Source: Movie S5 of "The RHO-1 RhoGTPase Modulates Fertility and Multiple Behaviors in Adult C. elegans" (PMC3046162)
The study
The authors use transgenes, some switched on by heat shock, to express constitutively active RHO-1 or its inhibitor C3 transferase in C. elegans, and test what changing RHO-1 signalling does to adult behaviour and reproduction.

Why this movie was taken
It is the wild-type (N2) reference for recordings of the reproductive system in transgenic animals. Adult hermaphrodites were paralysed with 0.1% tricaine and 0.01% tetramisole for 30 minutes, mounted on agarose pads and filmed with a 40x objective. It is a single greyscale transmitted-light view of part of one animal, with no fluorescent marker and no labels. Images were taken every 3 s for 45 min; the file's 898 frames fit this, though many are near-duplicates. No clock or scale bar is printed. The caption does not say whether this animal was heat shocked. The paper does not point out individual structures in the frames.

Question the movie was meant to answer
In a wild-type adult, what do the oocytes, the surrounding sheath cells and the spermatheca do during the recording, and does any ovulation take place?

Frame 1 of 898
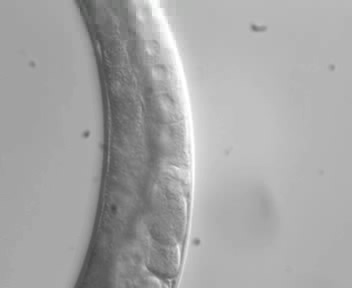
The hermaphrodite's proximal gonad is a production line. Oocytes arrested in meiotic prophase enlarge in single file inside a thin, contractile sheath, with the oldest next to the spermatheca, the sperm-storing chamber where fertilization occurs. From other work, major sperm protein triggers maturation and stronger sheath contractions; the nuclear envelope breaks down, the sheath pulls the dilating spermatheca over the oocyte, and the fertilized egg passes into the uterus. Unanaesthetized young adults do this roughly every 20–25 minutes per arm, so 45 minutes could capture an ovulation. RHO-1 promotes actomyosin contractility, and this wild-type animal sets the baseline for transgenic animals in which that signalling is altered.

Here the oocytes lie along one side of the body beside the granular intestine, and round, clear nuclei in several of them show that they have not matured. The most proximal oocyte, beyond a distinct cell boundary, holds only a diffuse pale area, probably its nucleus out of focus, so its stage is uncertain. The folded tissue next to it is probably the spermatheca, apparently without an oocyte inside. Beyond it, rounded, sharply outlined bodies are probably embryos in the uterus, which would mean earlier ovulations succeeded. The sheath is too thin to resolve, and one frame cannot show whether it is contracting.

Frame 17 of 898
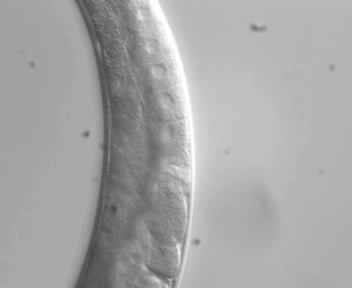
The ovary is holding still: over about 48 s no oocyte matures or moves visibly toward the spermatheca. The most proximal oocyte still has its pale area, now more oval and with a faint darker rim on one side. This favours a nucleus with its envelope still present, although the image is also cleaner than at the start, so I would not read it as a change in the cell. In unanaesthetized worms, nuclear envelope breakdown comes roughly five to six minutes before ovulation, so an intact nucleus would mean that none is imminent.

The older oocytes behind it keep their round nuclei and spacing, and the boundary between the two most proximal cells stays put, so the sheath is not visibly squeezing or dragging them. Weak basal contractions could be missed at this sampling, or damped by the anaesthetic. The folds of the probable spermatheca stay closed, and the probable embryos have not shifted.

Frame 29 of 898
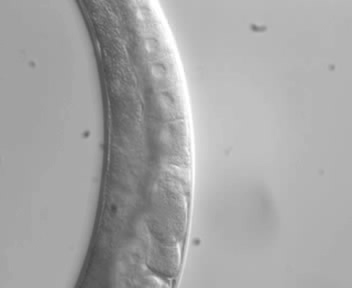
The ovary stays in its resting state for another 36 s or so: no oocyte visibly matures, and none advances toward the spermatheca. The second-oldest oocyte keeps its rounded nucleus; it blurs briefly along the way but regains the same outline, too quickly and reversibly to be nuclear envelope breakdown. The most proximal oocyte keeps its pale central area in the same place, but its margin is still too soft to prove that the envelope is intact.

The boundary between these two cells neither bows nor shifts, so the sheath is not producing a contraction strong enough to move them. That fits the quiet part of the ovulation cycle, though anaesthetic suppression could look the same. The folded tissue beyond the oldest oocyte shows no sustained opening, and the probable embryos hold their positions, so nothing has passed into the uterus.

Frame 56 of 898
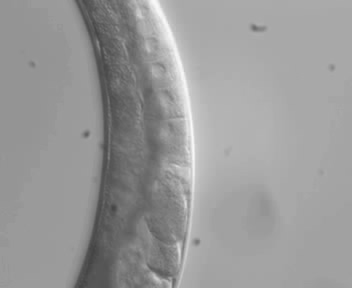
The oocytes keep resting in file for another 81 s or so, to nearly three minutes, but the gonad around them is not completely still. Since the start, the oocyte boundaries, the probable spermatheca and the near end of the probable embryos have all crept distally by roughly a sixth of a nuclear diameter or more, while the body wall and the material outside the worm stay fixed. Because spermatheca and embryos move with the oocytes, this looks like the reproductive tract settling as a unit, perhaps as muscle relaxes under anaesthetic, and not like the sheath pulling an oocyte. The boundary between the two oldest cells also looks crisper and straighter at the end, but the intestine changes appearance at the same time, so focus explains that better.

The most proximal oocyte still has its pale area, now with a short dark edge on one side like the rims of the younger nuclei. This modestly supports an intact nuclear envelope, and so continued prophase arrest, although the outline is incomplete. The probable spermatheca stays folded, so there is no ovulation. Three quiet minutes are still well within a normal interval between ovulations.

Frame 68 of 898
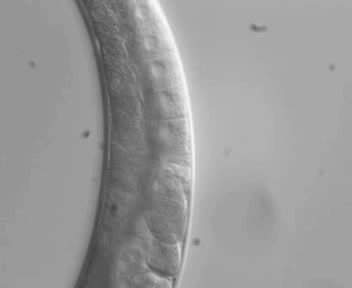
The ovary stays quiescent for another 36 s, taking the quiet stretch past three minutes. The oocytes keep their order and spacing, and the boundary between the two oldest holds its place, so the sheath is not moving them detectably. The second- and third-oldest oocytes keep their nuclei, as expected for cells still held in prophase while the oldest waits its turn.

The oldest oocyte remains ambiguous. Its pale area persists, but the short dark edge I took as modest support for an intact nuclear envelope now looks like a diffuse, grainy patch, so that support weakens. Early envelope breakdown could look like this, but so could a nucleus lying slightly out of focus, since its sharpness has varied before. A pale area that shrinks or fills with granular cytoplasm while the younger nuclei stay sharp would favour breakdown. The probable spermatheca remains folded and the probable embryos have not shifted, so no ovulation has begun.

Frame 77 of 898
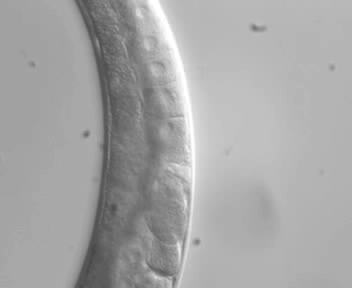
The ovary remains quiescent for another 27 s or so, and the oldest oocyte now looks more like a cell still held in prophase. The diffuse, grainy patch beside its pale area has resolved again into a short dark edge around a small oval. A dissolving envelope should not regain a rim, so the early breakdown I raised in the last note now looks less likely than a nucleus drifting in and out of focus. The outline is still incomplete, so arrest is probable rather than proven.

The boundary between the two oldest oocytes sharpens next to the body wall and fades deeper in, but it does not shift or bow, so there is no sign of the sheath pulling on it. The younger oocytes keep their nuclei and spacing, the probable spermatheca stays folded, and the probable embryos hold their places. Nearly four minutes in, no ovulation has begun, which is still compatible with a normal interval.

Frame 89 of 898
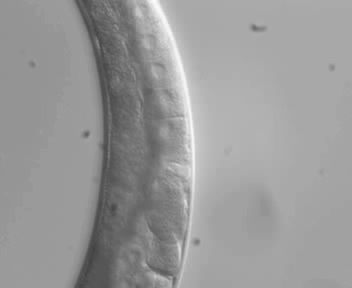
The ovary stays quiescent for another 36 s or so, to about four and a half minutes. The oocytes keep their order and spacing, and the oldest does not advance toward the spermatheca.

The oldest oocyte keeps both its pale area and the short dark edge beside it. The edge looks a little weaker at the very end, when the brightness of the whole image drops, but it is still well above the texture of the surrounding cytoplasm, and the second-oldest nucleus keeps its edge too. This favours a nuclear envelope that is still present and a cell still in prophase arrest, as expected if no ovulation is imminent.

The boundary between these two oocytes can now be traced deeper into the gonad but shows no bowing or jerk, so it gives no evidence of sheath pulling. The probable spermatheca stays folded: no ovulation yet.

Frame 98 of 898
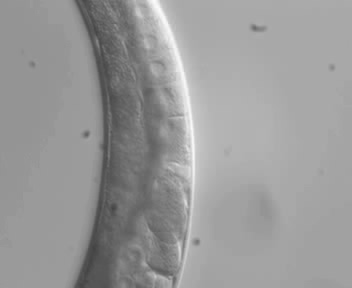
The ovary stays quiescent for another 27 s or so, to nearly five minutes, with the oocytes keeping their order and spacing and the oldest making no advance toward the spermatheca.

All three of the oldest cells still look arrested in prophase. The third-oldest oocyte shows an almost complete nuclear rim, and the second-oldest keeps the dark edge beside its pale nucleus. The oldest keeps its pale area, with a compact dark patch between it and the neighbouring cell. The patch sits where the younger nuclei have their shaded rim and is as strong as in the first minutes, so it is probably the edge of the oldest nucleus, seen less sharply because that nucleus lies deeper. An envelope still present at this point would make ovulation unlikely in the next few minutes.

The boundary between the two oldest cells fades again on its inner side without a jerk or bend, so it shows no sheath pull. The probable spermatheca remains folded.

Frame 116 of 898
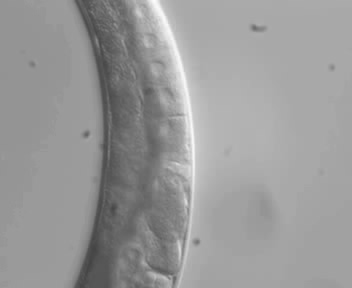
The ovary still makes no ovulatory movement over the next 54 s or so, to nearly six minutes, and the oldest oocyte gives no sign that it has begun to mature. Its pale area keeps its size, and the dark patch next to the neighbouring cell is still there, although by the end it looks narrower and pressed close to the cell boundary. The second-oldest oocyte keeps a curved dark edge around its pale nucleus, and the third-oldest a recognisable rim.

A nuclear edge that persists is what prophase arrest predicts. The narrowing of the oldest cell's edge is worth following, because breakdown of the envelope should remove it for good in this cell only, whereas a nucleus drifting in focus should let it return.

The boundary between the two oldest cells briefly extends farther inward, then fades again without bowing, so the sheath is not visibly pulling. The probable spermatheca stays folded.

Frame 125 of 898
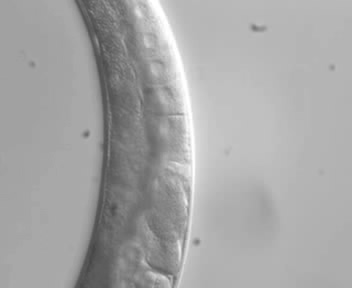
The ovary stays in its holding state for another 27 s or so, just past six minutes, with no oocyte advancing and no ovulation beginning. The third-oldest oocyte keeps an almost complete nuclear rim and the second-oldest its curved edge, so both are still in prophase. The oldest keeps its pale area at the same size, with a small dark edge still wedged between it and the cell boundary. Its envelope has therefore probably not broken down, although this edge is much shorter than those of its neighbours and easily lost against the boundary.

The boundary between the two oldest cells tilts slightly, then flattens and can be faintly followed inward. A weak sheath twitch could do this, but the change is too small to separate from variation in focus and compression. The probable spermatheca stays folded. With no cell clearly out of arrest, the quiet sheath is what this phase of the ovulation cycle predicts.

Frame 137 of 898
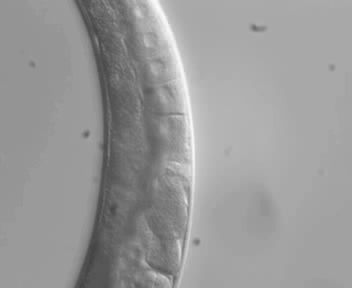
The oldest oocyte begins to look different from its neighbours over these 36 s, to nearly seven minutes. The dark edge beside its pale area weakens toward the end, while the third-oldest oocyte keeps its ringed nucleus and the second-oldest its curved edge. A nuclear envelope starting to break down would fade in one cell in this way. The edge also lies directly under the cell boundary, however, and contrast shifts across the whole image at the last moment, so a small change in the depth of the nucleus could look the same. The pale area itself looks mottled only at the very end and keeps its size. If breakdown is beginning now, the timing in unanaesthetized worms would put ovulation near minutes twelve to thirteen.

The oocytes keep their order and spacing, and the oldest neither rounds up nor advances. The boundary between the two oldest cells stays flat, so the slight tilt noted earlier did not develop into a sustained sheath pull. The probable spermatheca remains folded.

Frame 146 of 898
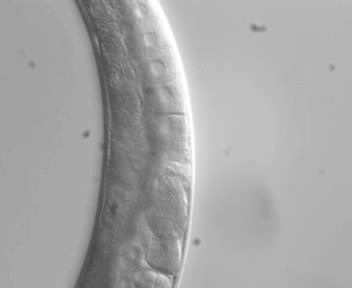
The ovary makes no ovulatory movement for another 27 s, past seven minutes, but the dark edge of the oldest oocyte's nucleus continues to fade toward the texture of the cytoplasm. The second-oldest oocyte keeps its curved nuclear edge at full strength and the third-oldest its ring, so the change is confined to the cell that should mature first. This is a modest sign of nuclear envelope breakdown. Against it, the pale area stays in the same place, keeps its size and looks smooth again, so granular cytoplasm has not entered it, and the earlier mottling was probably image variation. A nucleus moving out of focus remains possible.

The boundary between the second- and third-oldest oocytes fades while staying in place, and the one between the two oldest remains straight, so neither shows the sheath squeezing. The oldest oocyte does not round up, and the probable spermatheca stays folded. This quiet still fits the interval between ovulations, though anaesthetic suppression of the sheath could look the same.

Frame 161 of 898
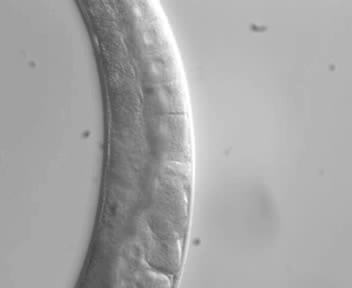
The oldest oocyte has now almost lost the dark edge of its nucleus, which by about eight minutes is hardly stronger than its cytoplasm, and its pale area also ends a little fainter. Cytoplasm beginning to mix into a nucleus with a dissolving envelope would give both changes. The third-oldest oocyte keeps its nuclear rim. The curved edge of the second-oldest softens slightly, so part of the fading is probably image quality, but that edge remains strong and the contrast between the two cells persists. Early maturation of the oldest oocyte alone is therefore plausible, though a nucleus lying deeper is not excluded.

The cell has not changed shape: it neither rounds up nor changes its contact with the probable spermatheca, which stays folded. The boundary between the two oldest cells stays straight, and the one between the second- and third-oldest becomes traceable again where it was before, so the sheath is not dragging or squeezing them detectably over these 45 s. No ovulation has begun.

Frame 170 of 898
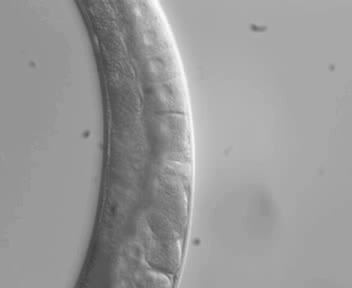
The ovary stays in its holding state for another 27 s, to about eight and a half minutes, with no oocyte advancing toward the probable spermatheca. The second-oldest oocyte regains the curved dark edge beside its pale nucleus, so the softening in the last note was image variation, and this cell is probably still in prophase like the ringed third-oldest.

The oldest oocyte keeps its pale area but gains no rim as its neighbour sharpens. That restores the contrast between them and keeps nuclear envelope breakdown possible, though a nucleus lying deeper would also stay blurred. The pale centre has not filled with granular cytoplasm, so breakdown is not shown.

The boundary between these two cells becomes traceable farther inward and looks very slightly arched, but it stays in place as the whole image sharpens, so I would not infer a sheath contraction. The probable spermatheca remains folded, the probable embryos hold their places, and no ovulation has begun.

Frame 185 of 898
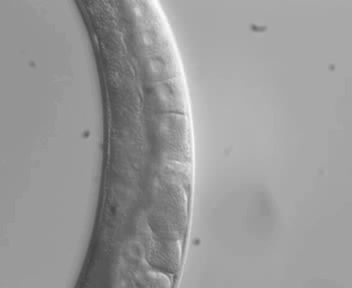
The ovary stays in its holding state for another 45 s, to just past nine minutes, with no firm advance in the maturation of the oldest oocyte. Its pale area keeps its size through most of the interval and looks smaller only at the end, when the brightness of the whole image drops, so this is not evidence that cytoplasm has filled the nucleus. The cell still lacks a clear nuclear rim, whereas the third-oldest nucleus shows a nearly complete ring and the second-oldest keeps its curved edge, both as expected in prophase arrest. That lasting difference keeps envelope breakdown plausible, but the persistent pale centre and the possibility of a deeper nucleus keep it unproven.

The slow distal creep of the first minutes has stopped: oocytes, probable spermatheca and probable embryos all hold position. The boundary between the two oldest cells flattens and then slopes slightly again without shifting, which does not establish sheath contraction. The oldest oocyte neither rounds up nor advances, and the probable spermatheca stays folded: no ovulation yet.

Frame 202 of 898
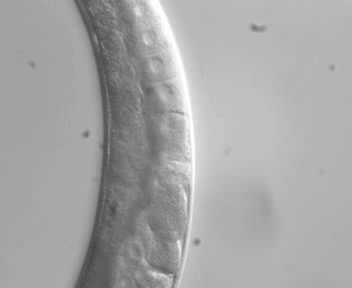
The ovary stays in its holding state for another 51 s, to just past ten minutes. The pale area of the oldest oocyte is bright again early in the interval, then dims to a small patch without disappearing, so its nuclear region has not yet been taken over by granular cytoplasm. The second-oldest oocyte keeps its dark nuclear edge and the third-oldest its ring, consistent with prophase arrest, while the oldest still lacks a comparable edge.

The boundary between the two oldest cells arches, flattens and arches again without moving toward the spermatheca. Weak sheath tension could do this, but the change is no larger than earlier image variation. If the envelope began to break down between minutes six and eight, when the edge faded, an unanaesthetized worm should round up this oocyte over the next few minutes and then contract its sheath vigorously. So far the oldest oocyte does not clearly round up or advance, and the probable spermatheca stays folded, so the question stays open.

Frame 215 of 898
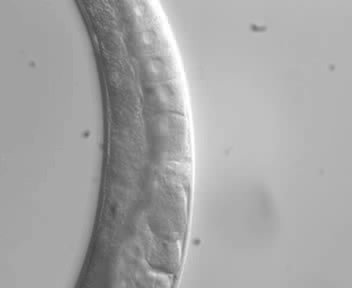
The ovary stays in its holding state for another 39 s, to nearly eleven minutes, and the oldest oocyte still gives no proof of maturation. Its pale centre brightens midway, then ends diffuse but still present, so granular cytoplasm has not replaced it. The second-oldest oocyte keeps its curved nuclear edge and the third-oldest its ring, consistent with prophase arrest.

The boundary between the two oldest cells is the one feature to watch: it stays arched through most of the interval, sloping at the body wall, and can be traced farther inward. Gentle, sustained sheath tension could hold it this way, but neither end shifts clearly toward the spermatheca, and slightly better focus would also reveal more of a curved boundary.

The oldest oocyte does not round up or advance, and the probable spermatheca stays folded. If its envelope began to dissolve when the nuclear edge faded, between minutes six and eight, a change of shape would be due soon, so continued quiet for several more minutes would weaken that idea or point to anaesthetic delay.

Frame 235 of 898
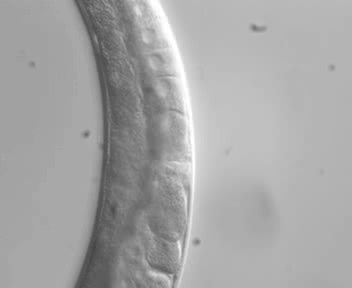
The oldest oocyte is lengthening and pushing or letting the younger cells move away from the spermatheca, so this is not yet ovulation. Over this minute, to nearly twelve minutes, the nucleus of the third-oldest oocyte and the boundaries on both sides of the second-oldest shift progressively distally by about a fifth to a third of a nuclear diameter, while the probable spermatheca, intestine and body wall stay put. That differs from the first minutes, when spermatheca and oocytes crept together. Growth or reshaping of the oldest cell, weak sheath tension, or relaxation could each slide the row within its tube. The boundaries also sharpen, which can mimic a small displacement, so the shift needs to persist or reverse smoothly to count.

The oldest oocyte looks slightly longer along the gonad, rather than rounding up as it would before ovulation in unanaesthetized worms. Its pale centre is drawn out and diffuse but still present, leaving its stage unresolved, while the second- and third-oldest keep rimmed nuclei consistent with prophase arrest. The probable spermatheca stays folded and the probable embryos hold their places.

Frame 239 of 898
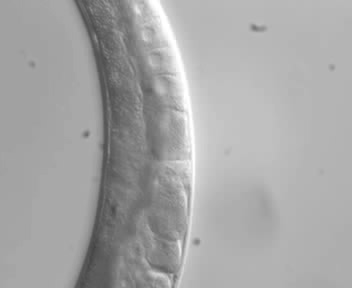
The small distal slide of the oocytes persists and extends slightly over these 12 s, making gentle sheath activity more plausible, though not proven. The boundaries on both sides of the second-oldest oocyte move a little farther from the spermatheca, while the intestine and body wall hold still. The rimmed nuclei of the second- and third-oldest oocytes move less lengthwise and edge slightly toward the intestine. Sheath tension, or relaxation after a weak squeeze, could shift cells this way, but a small change in focal depth could too.

The oldest oocyte's spermathecal margin flattens and becomes traceable farther toward the gonad's interior. This could be a slight shape change, but compression makes that edge unreliable, and the cell has not clearly rounded up. Its pale centre fades and spreads without a rim; one brief fade cannot establish nuclear envelope breakdown. The probable spermatheca stays folded and the probable embryos stay put, so ovulation has not begun.

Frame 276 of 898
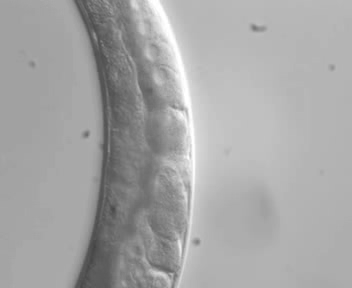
The oldest oocyte is now probably maturing. Over these 111 s, to nearly 14 minutes, it changes from a box pressed against its neighbours into a rounded cell. Its distal corner pulls in near the body wall first; then the spermathecal end loses its flat edge and curves. The pale centre narrows, shifts distally and merges into granular cytoplasm, as expected after nuclear envelope breakdown. In unanaesthetized worms, this rounding, called cortical rearrangement, follows or accompanies breakdown and precedes ovulation by roughly three minutes. It probably reflects reorganization of the oocyte's cortex, perhaps with some sheath squeezing.

The second- and third-oldest oocytes keep rimmed nuclei, so only the oldest appears to have left arrest. Both nuclei move distally by more than half a nuclear diameter while the intestine and probable spermatheca hold still, making their displacement more than refocusing, though rounding and sheath tension cannot be separated as causes.

The moment of breakdown remains uncertain: the nuclear edge of this cell had already faded minutes ago, but its pale centre is lost only now. The probable spermatheca does not visibly open, and the oocyte has not entered it.

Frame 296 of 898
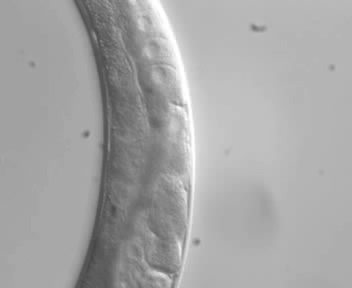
Ovulation is under way: over these 60 s, to nearly 15 minutes, the oldest oocyte is driven proximally and is probably entering the spermatheca. It starts rounded. From about frame 281 its spermathecal end loses its curve and flows along the body wall, advancing by about one nuclear diameter in less than a minute, while the folded band that separated it from the nearest embryo flattens away in front of it. In the last 20 s or so its distal part narrows sharply. The second-oldest oocyte's inner corner and the edge of the intestine move into the vacated space, so this is real displacement rather than refocusing.

The oocyte now occupies the place where the folded chamber lay and nearly abuts the embryo beyond, as expected if the spermatheca has opened around it. The opening itself is not resolved. In other work the sheath both pushes the oocyte and pulls the spermathecal neck over it (PMC6473838), and here the neck cannot be traced well enough to tell the two apart.

The second- and third-oldest oocytes keep rimmed nuclei in nearly the same place, so the movement centres on the oldest cell. Its speed supports an active sheath squeeze and makes complete suppression of the sheath by the anaesthetic unlikely.

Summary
The wild-type gonad stores prophase-arrested oocytes in single file and releases the oldest through the spermatheca, driven by the contractile sheath. From other work, sperm signals trigger maturation and intensify sheath contraction. For about 11 minutes here the row is quiet. Oocytes, probable spermatheca and embryos creep distally together over the first eight minutes, then pause. The nuclear edge of the oldest oocyte fades between about 6.5 and 8 minutes while its neighbours keep theirs. From about 11 minutes this cell lengthens and the younger oocytes shift distally while the spermatheca stays put. By 14 minutes the oldest oocyte has rounded and its pale centre has merged into granular cytoplasm, as in maturation. Between about 14 and 15 minutes (frames 281–301) it moves into the place of the spermatheca, and curved folds close behind it. The younger oocytes then slide partly back. The egg stays in the spermatheca for about ten minutes. From about 24–25 minutes the chamber's folds thicken behind it, and by about 27.5 minutes (frame 550) it lies in the uterus against the older embryo, which is pressed shorter, with the refolded spermatheca behind it. No second oocyte enters before the end.

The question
Yes: one complete ovulation takes place, from entry at about 14–15 minutes to exit at about 25–27.5 minutes. The oocytes stay in file until the oldest alone matures. The spermatheca starts folded, holds the egg, then constricts behind it and refolds. Its identity is supported by the egg lodging there and later leaving for the uterus, although its distal opening and its valve to the uterus are not resolved. The sheath cells are not resolved either, so their contraction is inferred from oocyte movement. No rhythmic contraction shakes the row during the quiet period. In the recording of heat-shocked worms expressing active RHO-1, the same measurement shows the row jerking several times a minute for about 20 minutes, so contractions of that strength would have been seen. Fertilization, eggshell formation and meiosis cannot be seen. The second-oldest oocyte's nucleus is lost from view at about 17 minutes, by refocusing, displacement or maturation, and I cannot say which; the third-oldest keeps its rim throughout.

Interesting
1. Two kinds of distal movement. In the first eight minutes the oocytes, spermatheca and embryo end creep together, the row by up to half a nuclear diameter, while the body wall stays fixed, which suggests the whole tract settling, perhaps under anaesthetic. After 11 minutes the row moves without the spermatheca because the oldest oocyte lengthens, and it partly springs back after ovulation. The displacements are well supported, their causes are not. Labelled sheath membrane and nuclei, with and without anaesthetic, would separate them.

2. Slow passage. The egg spends roughly 10–12 minutes in the spermatheca. One review of the cycle gives 3–5 minutes (PMC7340503), but a representative wild type under the same anaesthetics began to exit at about six minutes and finished by ten (PMC3650001). This animal is thus at the slow end, perhaps through anaesthetic or individual variation. Spermathecal calcium imaging would show whether its contractions start late.

3. One-cell maturation. Only the oldest nucleus loses its edge, some 6–7.5 minutes before entry, close to the five to six minutes quoted for envelope breakdown in unanaesthetized worms. Its pale centre persists for several more minutes, however, so a nucleus sinking out of focus could explain the early fading. A nuclear-envelope marker would date breakdown.

